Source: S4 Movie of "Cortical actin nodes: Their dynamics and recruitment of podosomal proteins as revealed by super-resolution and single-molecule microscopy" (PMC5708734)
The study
The authors use super-resolution and single-molecule fluorescence microscopy to examine actin structures near the plasma membrane of cultured NRK cells (fibroblastic rat kidney line): stress fibres, a fine meshwork and small actin clusters. They also test which actin-binding and actin-regulating proteins are found at the clusters.

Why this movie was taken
It follows individual molecules of N-WASP, a cytoplasmic actin regulator, at the ventral membrane (facing the coverslip) of a living cell at 37°C, with no drug treatment stated. Green is Lifeact-mGFP, which labels actin filaments; red is Halo-tagged N-WASP labelled with the dye TMR, imaged at single-molecule level. Single merged panel, two-colour TIRF, which shows only about the first 100 nm above the glass. Recorded at 60 Hz (16.7 ms per frame); no clock is printed. The methods say green was recorded before red, so the green layer may not be strictly simultaneous; this is unsure. The fine meshwork is not resolved by TIRF. Scale bar 5 µm.

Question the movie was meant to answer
Where do N-WASP molecules appear at the ventral membrane relative to the actin structures, and how do they behave over time?

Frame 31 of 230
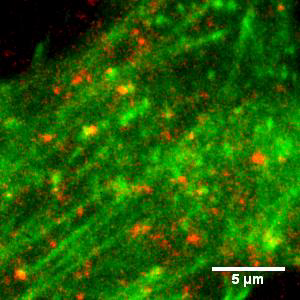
The flat ventral cortex of an NRK fibroblast contains several actin structures: contractile stress fibres, small actin clusters, and a fine meshwork that TIRF cannot resolve. N-WASP is known from other work to be autoinhibited in the cytosol until Cdc42, PIP2 and SH3-domain adaptors open it at the membrane, where it activates Arp2/3 to nucleate branched actin. Freely diffusing N-WASP should move too far within a 16.7 ms exposure to form a sharp spot, so discrete Halo-TMR spots probably mark molecules held at or near the membrane. The experiment asks where this happens and for how long.

As the recording begins, Lifeact shows near-parallel stress fibres running through the lower-left part of the cell, with compact actin patches scattered across a diffuse actin layer. N-WASP is already present as dispersed spots rather than lining the fibres. Several overlap or abut actin patches, notably in the upper-left interior, while other strong spots, including two on the right side of the cell, have no equally distinct patch beneath them. The broadest, brightest spots may hold several molecules, perhaps at endocytic sites. A few faint signals beyond the cell edge warn that some weak spots are background. One frame cannot separate lasting binding from chance overlap.

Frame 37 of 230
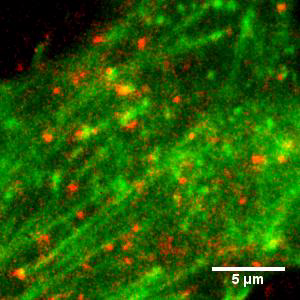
N-WASP is exchanging on and off, or moving along, the ventral membrane within 100 ms. The stress fibres and patches beneath hold their places, but the Lifeact layer behaves as a running average of about half a second, so it would hide actin remodelling this fast. The N-WASP signals behave in at least two ways. Some stay put throughout, including one at the upper-left actin patch and others with no distinct patch under them, so N-WASP can be held without a visible cluster.

Others are mobile or brief. Signal overlaps a central patch for a few frames, then lies beside it, leaving the actin behind. A new spot appears in the left interior and persists, while a bright one in the lower part of the cell fades within about four frames, by unbinding, leaving focus or TMR bleaching or blinking. A broad lower-central group separates into compact spots, probably several molecules diffusing apart, which weakens my earlier endocytic-site guess for such broad signals. Signal also appears beside an elongated patch, but whether it docks there is unclear.

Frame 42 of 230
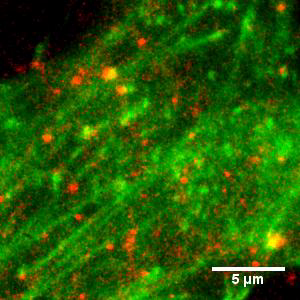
N-WASP gathers at two actin patches that were already there, within about 80 ms. At the upper-left patch, where N-WASP was a small spot on one flank, a second signal appears just outside, toward the cell edge. It then bridges to the patch, and a broader, brighter N-WASP signal stays there for the last three frames. This looks like lateral capture of molecules diffusing on the membrane, though separate landings from the cytosol could look the same. The large lower-right patch, which carried weaker N-WASP from the start of the recording, gains much more from frame 38 and keeps it.

Capture is not universal: N-WASP beside the central elongated patch is gone within about three frames, so that contact was probably a passing encounter. A strong right-side spot away from any distinct patch dims sharply, by unbinding or dye loss, while others without a patch stay fixed. The patches themselves keep their positions, so N-WASP is joining existing actin; whether it activates Arp2/3 there cannot be seen.

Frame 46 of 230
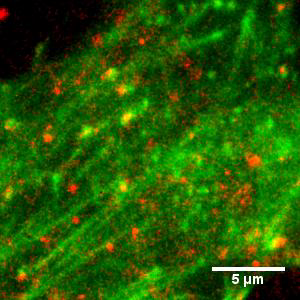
N-WASP is turning over at actin patches that themselves stay put, so a patch seems to act as a dwell site that molecules enter and leave. On the elongated patch in the upper-left interior, N-WASP builds up over the last two or three frames at the end facing the neighbouring patch, forming a compact spot that overlaps the actin. N-WASP also arrives on a small central patch and stays for about three frames. Meanwhile the upper-left patch loses much of its broad signal in the final frame, and the large lower-right patch keeps N-WASP mainly on one flank, so the gatherings I described earlier were partly short-lived.

Away from patches, a compact spot near the upper-left edge spreads and fades over about 50 ms, which suits release and diffusion better than one-step bleaching. Other patch-free spots stay fixed, and one on the right strengthens and persists, so a visible cluster is not required for holding N-WASP. A bright spot beyond the cell edge is background.

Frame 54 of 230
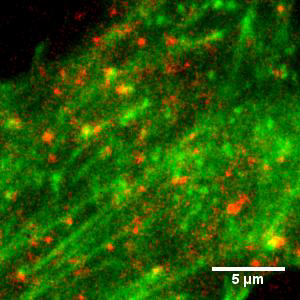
N-WASP shifts from mobile to immobilised at a membrane site with no distinct actin patch. In the right-hand interior, a diffuse N-WASP haze is joined at frame 47, and replaced over the next few frames, by a compact signal that appears within a frame or two and is still there, about twice as large, at the end. The smear probably reflects molecules diffusing during each exposure, then being trapped, with more joining beside a spot that was already fixed there; fresh landings from the cytosol or an arriving vesicle could also account for so abrupt an onset. Whether actin responds cannot be told, since the Lifeact layer is averaged over about half a second.

On the elongated patch, N-WASP moves along the actin: the signal at the end facing the neighbouring patch spreads at frames 48–49, lies at the middle of the patch by frames 50–51, about 0.8 µm away, and is gone by frame 53 while the patch remains. The molecules probably slid or hopped along it, though a second arrival is possible. The small central patch loses its signal too. By contrast, N-WASP stays at the upper-left patches and the large lower-right one. The right-side spot I called persistent disappears after frame 51, by unbinding or dye loss.

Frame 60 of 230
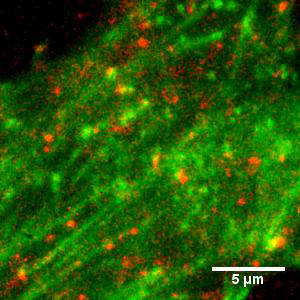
N-WASP at the right-side, patch-free site proves only briefly trapped: the large signal shrinks in one frame and is gone by the next, after about 150 ms at one place, leaving the small fixed spot beside it. Several molecules seem to have left almost together, as they might on one carrier or complex, although loss this sharp could also come from the dye. My earlier "immobilised" therefore meant a short confinement. Farther up the right interior, N-WASP forms a new compact spot around frame 57 that lasts to the end.

The actin patches differ in how long they hold N-WASP. The two upper-left patches and the large lower-right one keep it throughout, mostly on one flank, whereas a far-left patch loses it. N-WASP also thins from the patch beside the elongated one, though an adjacent spot stays. A mobile smear reaches the elongated patch around frames 56–57 but does not settle, so contact alone does not ensure capture; occupancy probably depends on available partners such as adaptors or Cdc42.

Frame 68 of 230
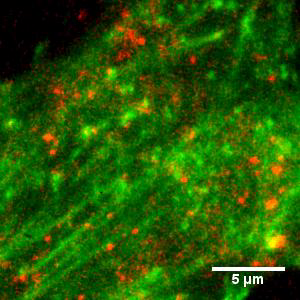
N-WASP leaves one actin patch while its neighbour keeps it, so two nearby patches hold the regulator for different times. Of the upper-left pair, the inner patch carries a compact N-WASP signal through frame 65 and has lost it by frame 67, although Lifeact still marks the patch; this limits my earlier picture of both as steady holders. Actin can therefore outlast a visible N-WASP dwell, though dye loss or unlabelled N-WASP could hide continued occupancy.

The elongated patch is visited again, mainly at its far end: N-WASP overlaps it at frame 60 and again at 63–64, is gone by frame 65, and gathers beside that same end at frames 67–68. It also disappears from the central patch, while the large lower-right patch retains it.

Away from distinct patches, a bright N-WASP signal appears just above the large lower-right patch within a frame or two at frames 67–68, too abruptly for gradual recruitment. N-WASP near the upper-left edge broadens into several neighbouring spots, probably a few mobile molecules or fresh landings. Two spots near the stress fibres stay fixed throughout, suggesting a more stable membrane anchor.

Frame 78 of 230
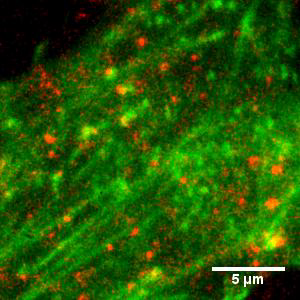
N-WASP returns to an actin patch it had just left, so a patch can be occupied again within 50 ms. At the inner patch of the upper-left pair, empty at frame 68, N-WASP reappears on the flank facing the cell edge by frame 70, broadens around frame 73 and is still there at frame 78, a dwell of at least about 130 ms. The outer patch keeps its signal. The elongated patch loses N-WASP from its far end by frame 70, then gains it at the end facing the neighbouring patch by frame 75; the gap suggests a separate arrival rather than sliding along actin. The small left-interior patch is visited at frames 75–76. On the patch beside the elongated one, overlap strengthens around frames 73–76, then weakens, while the actin stays put. Such re-use may mean that binding partners remain at the patch, though with so much N-WASP passing, chance returns and dye blinking could look the same.

Near the upper-left edge, the diffuse N-WASP group disperses by about frame 73, leaving one compact, stationary spot with no distinct patch beneath it. The mobile and anchored populations therefore lie side by side. Several right-side spots also stay fixed.

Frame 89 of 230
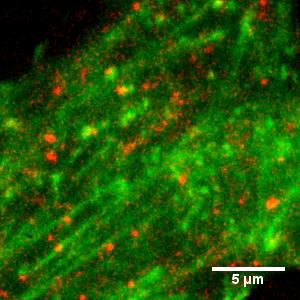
N-WASP leaves even its most durable dock while the actin remains. The large lower-right patch, which had carried N-WASP from the start and strongly since about frame 38, keeps a strong signal to frame 83, dims by frame 85 and has only a faint remnant on one flank by frames 87–89, although Lifeact still marks it. My "steady holder" was therefore a dwell or series of dwells lasting roughly 0.8 s; gradual loss suggests several molecules leaving or bleaching one after another.

The upper-left pair stays occupied. The inner patch's signal swells around frames 85–87 and then narrows, probably because extra molecules join briefly while a core remains. The elongated patch has N-WASP at both ends at frame 80, loses it by frames 82–83 and stays empty. On the patch beside it, a mobile N-WASP group makes contact at frame 83 and lies clear by frame 85, while a small flank spot persists.

Two patch-free spots on the right disappear, yet a neighbour nearer the large patch stays fixed, so anchoring lifetimes vary without visible actin patches too.

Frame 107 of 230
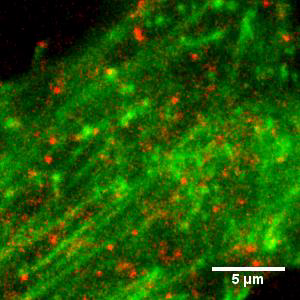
N-WASP empties from one actin patch over about 150 ms while its neighbour stays occupied. On the inner patch of the upper-left pair, it thins through frames 92–95 and is gone by frame 98; Lifeact still marks the patch, which is only crossed by a faint haze and stays without a spot to frame 107. The outer patch retains N-WASP on its edge-facing flank, and a compact spot persists on the inward flank of the patch beside the elongated one. These offset, lasting contacts suggest attachment beside the actin-rich core, although the channels may not be strictly simultaneous.

N-WASP returns to the large lower-right patch around frames 98–104, strongest at 102, then mostly leaves it, so this site is occupied repeatedly. The bright patch-free spot above it shrinks from frame 93 and is gone by frame 97, after about half a second, so that anchor was also temporary. Two broad spots at the left shrink to compact ones, probably as some molecules leave or bleach while others remain held. Two spots near the stress fibres stay fixed throughout, so stable and transient anchoring coexist.

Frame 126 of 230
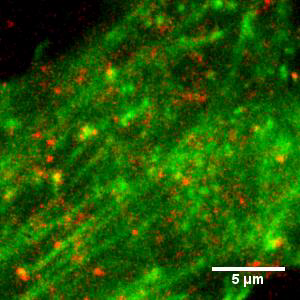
N-WASP reloads onto actin patches that stay in place. On the large lower-right patch, N-WASP builds up by frame 113 and is still there at frame 126, over 200 ms later, mainly on one flank by the end. On a small left-interior patch, N-WASP lies just below the actin around frames 110–113 and moves off or unbinds, then appears directly over it by frame 123 and stays to frame 126. Other spots were nearby just before, so lateral capture is plausible, but landing from the cytosol would look the same. The patch beside the elongated one also gains N-WASP.

Other encounters fail: the patch at the upper end of the stress fibres carries N-WASP at frame 120, then loses it, and a broad group nearby at frame 123 has dispersed by frame 126.

Of the two spots near the stress fibres, one persists but the other is lost between frames 117 and 120, so that "stable" anchor also ends, by unbinding or dye loss.

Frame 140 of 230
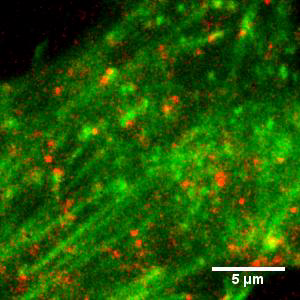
N-WASP docks beside the outer upper-left patch and stays: a new compact spot appears within about two frames at frames 129–130, about 0.7 µm from the patch centre, and holds its position to frame 140, next to the signal already there. Its neighbours turn over much faster. On the left-interior patch that had just reloaded, signal is strong to about frame 129 and absent by frames 132–135; N-WASP appears just below the patch at frame 138 and over its upper edge at frame 140, through lateral encounter or a new landing. The elongated patch gains N-WASP at the end facing the neighbouring patch around frames 133–136, loses most of it by frame 138, and has a spot beside that end at frame 140.

A diffuse N-WASP smear lies along a stress fibre at frames 133–138, about 1 µm farther down by the end, then vanishes. That is far too fast for actin flow, so it probably reflects membrane diffusion or successive molecules.

Anchoring persists alongside this traffic: the spot flanking the neighbouring patch and the remaining one near the fibres stay fixed. A bright patch-free cluster forms in the right interior over frames 136–140.

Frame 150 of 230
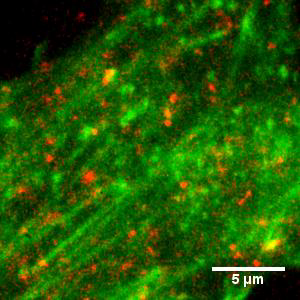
N-WASP builds up at a fixed, patch-free site in the left interior: a loose signal appears at frames 146–147, compacts by frame 148 and is larger and brighter by frame 150. Growth in place over about 50 ms suggests several molecules joining a local anchor, although a vesicle carrying N-WASP into the TIRF field could look the same; Lifeact does not change, but it is averaged over too long a time to show so brief a response. The similar cluster in the right interior is gone by about frame 143, so such gatherings can be very short-lived.

Beside the new site, N-WASP lies next to the small actin patch at frames 142–143, spreads diffusely over its lower part at frame 145 and has left by frame 150, probably a passing encounter rather than docking. The elongated patch also ends empty. N-WASP persists on the outer upper-left patch and the large lower-right patch, broad and strong on both at the end, and the flank spot and one spot near the fibres stay fixed.

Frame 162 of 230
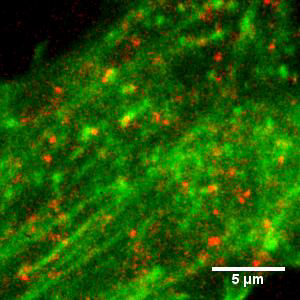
N-WASP disperses from the left-interior site without an actin patch as fast as it gathered there. The compact signal opens into a loose group of spots by frame 152 and is gone by frame 154. Several molecules escaping a weak, short-lived anchor would explain this better than one dye bleaching. N-WASP also leaves the large lower-right patch over frames 152–156 while the actin stays; a spot just beside it remains.

Elsewhere, N-WASP overlaps the middle of the elongated patch at frames 158–159, is absent at frame 160 and appears brightly at the end facing the neighbouring patch at frame 162. The two contacts fall at different places, so rapid re-encounter or separate arrivals fit better than one blinking dye. The inner upper-left patch, mostly empty until then, is contacted again at frames 162–163. A bright actin bundle in the upper right holds N-WASP through frames 154–160, then largely loses it.

The outer upper-left patch, the flank spot and the remaining spot near the fibres keep N-WASP, so durable anchoring continues amid fast exchange.

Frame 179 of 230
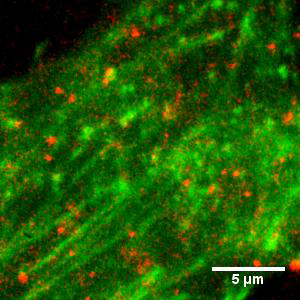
N-WASP loses one of its most durable sites beside actin. The flank spot on the patch next to the elongated one had stayed fixed since the recording began. Around frames 167–168 more N-WASP overlaps the neighbouring actin, and by frames 171–174 a loose group of spots lies just outside it, toward the elongated patch, while the flank spot itself does not move. It then disappears within two frames, at 175–176, while Lifeact still marks the patch. My "durable anchoring" there was therefore a dwell of about 2.4 s, ended by sudden unbinding or dye loss; the mobile group was probably passing, although it could have helped displace it.

Patch-free sites release N-WASP too. A large, bright signal in the lower right shrinks and vanishes between frames 165 and 167. Of two neighbouring spots farther up, the one fixed since the start is also lost within two frames, by frame 177, as haze surrounds them; the loss suits one molecule or complex leaving, or bleaching, better than gradual dispersal.

The elongated and inner upper-left patches end nearly free of N-WASP. The outer upper-left patch and the remaining spot near the fibres keep theirs, so residence times still vary widely between sites.

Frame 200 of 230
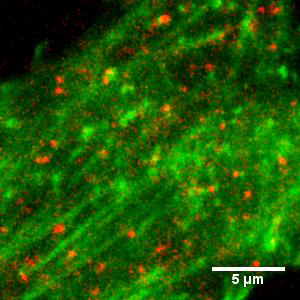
A mobile N-WASP signal moves along the membrane into a fixed one near the upper-left edge and is held there briefly. Two patch-free spots lie about 1.2 µm apart until frame 188. The inner one blurs into a streak at frame 189, closes on the fixed spot over frames 190–192 and merges with it at frame 193, covering about 1 µm in under 70 ms. The merged signal stretches toward the cell edge at frames 196–197 and becomes two spots about 0.7 µm apart, both still present at frame 200. Lateral diffusion followed by local trapping explains this best; a new landing is less likely, since the approach can be followed frame by frame.

N-WASP also reoccupies the patch beside the elongated one, which had lost its flank spot by frame 176. Loose signal surrounds the actin at frame 189, condenses on the lower flank by frame 193, stays at frame 197 and is gone by frame 200, while Lifeact still marks the patch. The actin therefore outlives the individual dwell, and binding partners may remain, or molecules may simply pass by chance. The large lower-right patch shows a faster version: strong overlap at frame 183 has mostly gone by frame 189. The outer upper-left patch keeps its N-WASP throughout, despite the broad cloud that passes beside it at frame 183.

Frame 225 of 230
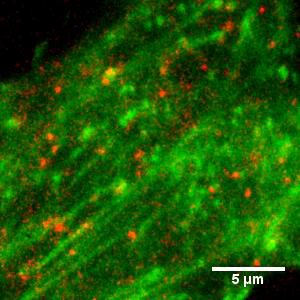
N-WASP keeps sampling the same actin patches, and most contacts are brief. On the inner upper-left patch it touches one flank at frames 204–207, is gone by 208, returns at 217–221 and is absent again at 225. The middle of the elongated patch is similarly visited at 207–209 and 218–222, with the actin unchanged each time. The patch at the upper end of the stress fibres, which earlier lost its signal, carries N-WASP again at 225. These sites may retain binding partners between visits, though passing molecules would return to any site by chance and dye blinking could mimic some returns.

The outer upper-left patch holds N-WASP throughout. Its two adjoining spots blend into a broader, brighter signal at 208–213 and then separate again, as if extra molecules joined briefly around a stable core. Near the cell edge, the second of the paired spots wanders back toward the fixed one over frames 206–208 and is gone at 209, so it was confined locally for about 0.2 s. Fixed spots also persist near the stress fibres, where a loose N-WASP group gathers around one by 225.

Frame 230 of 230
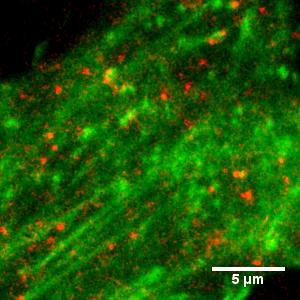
N-WASP docks on the inner upper-left actin patch for about 50 ms while the actin stays in place. The patch is nearly free of N-WASP at frame 225, gains signal by 227, carries a compact, bright overlap at 228–229 and keeps only a remnant on its outward flank at 230. N-WASP likewise gathers at the far end of the elongated patch over frames 226–228 and has largely left by 229. Mobile haze between these sites at 227 suggests that diffusing molecules feed both, though direct landings remain possible.

The loose group near the stress fibres disperses by 228, leaving its fixed core, so that gathering was transient. Close by, N-WASP reappears at frames 228–230 within 0.1 µm of the place where a fixed spot was lost around frame 119. The patch at the fibres' upper end keeps N-WASP until 228 and loses it abruptly by 229. On the right, two patch-free sites enlarge by 229–230, while the outer upper-left patch stays occupied.

Across the movie, N-WASP thus mixes brief repeated visits with rarer long dwells, both at actin patches and away from them. Whether these contacts activate Arp2/3 remains unseen.

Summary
N-WASP is known from other work to be autoinhibited until membrane partners such as Cdc42, PIP2 and adaptors open it to activate Arp2/3. Here N-WASP exchanged rapidly at a ventral actin cortex whose stress fibres and patches, visible as the recording begins (frame 31), were still in place 3.3 s later (frame 230). At most patches N-WASP arrived, stayed for roughly 50–250 ms, left and often returned, as on the inner upper-left patch and the elongated patch. Some dwells were longer. The large lower-right patch held strong N-WASP from about 0.1 to 0.9 s (frames 38–85) and again later, the flank spot beside the elongated patch until about 2.4 s, and the outer upper-left patch throughout, joined by a second lasting spot at 1.6 s. Away from distinct patches, N-WASP also formed mobile haze, brief gatherings (right interior, 0.3 s; left interior, 2.0 s) and long-fixed spots, several of which vanished within two frames. One spot near the cell edge could be followed moving laterally into a fixed one, but elsewhere lateral capture and landing from the cytosol could not be separated, and dye loss or blinking could end or mimic dwells.

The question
The movie answers partly. N-WASP appears across the ventral membrane, on or beside some actin patches but mostly at places without one; it does not line stress fibres. Frames 31, 54, 107, 162 and 230 all show N-WASP at the outer upper-left patch and at a patch-free spot nearby. Frames 68–78 and 225–230 show repeated visits to patches, and 47–56 and 146–154 brief patch-free gatherings. Patches are modestly preferred: after steady background is removed, 6–9% of new N-WASP spots start within 0.2 µm of a distinct patch, against about 4% when positions are shifted at random. Chance alone would still bring each patch about two arrivals in 3.3 s, so repeated visits by themselves do not prove reusable docking. This is one cell, and membrane lying closer to the glass could add to the preference. The Lifeact layer behaves as a running average of about half a second, so actin responses to brief N-WASP visits would be hidden. TIRF cannot show N-WASP's relation to the fine meshwork, and Arp2/3 activation is not visible.

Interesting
1. N-WASP sits beside the actin core: about 0.2 µm off centre on the cell-edge side of the outer upper-left patch, and about 0.55 µm off on the opposite side of the patch beside the elongated one. Opposite offsets argue against a simple channel shift, so N-WASP may mark a membrane nucleation zone, although the farther spot could belong to a separate structure. The offsets are clear, the meaning a guess; test with two-colour super-resolution and bead registration.

2. N-WASP keeps one patch-free spot near the upper-left edge, and another on the right, in every frame of the 3.3 s. The anchor could be a vesicle, an adhesion or an adaptor cluster; in HeLa cells N-WASP is moderately enriched at flat clathrin plaques (PMC5511353). The persistence is clear, the anchor a guess; test by co-imaging clathrin, paxillin and Nck or Grb2. Sparse labelling would distinguish one molecule from several.

3. N-WASP reappears near the stress fibres (frames 228–230), within 0.1 µm of a fixed spot lost around frame 119, after brief returns at frames 131 and 206. Docking sites may therefore be reusable without visible actin. Low confidence, since blinking or chance arrivals could explain it; test with longer tracking, dye-blinking controls and N-WASP lacking its GTPase-binding or proline-rich domain.

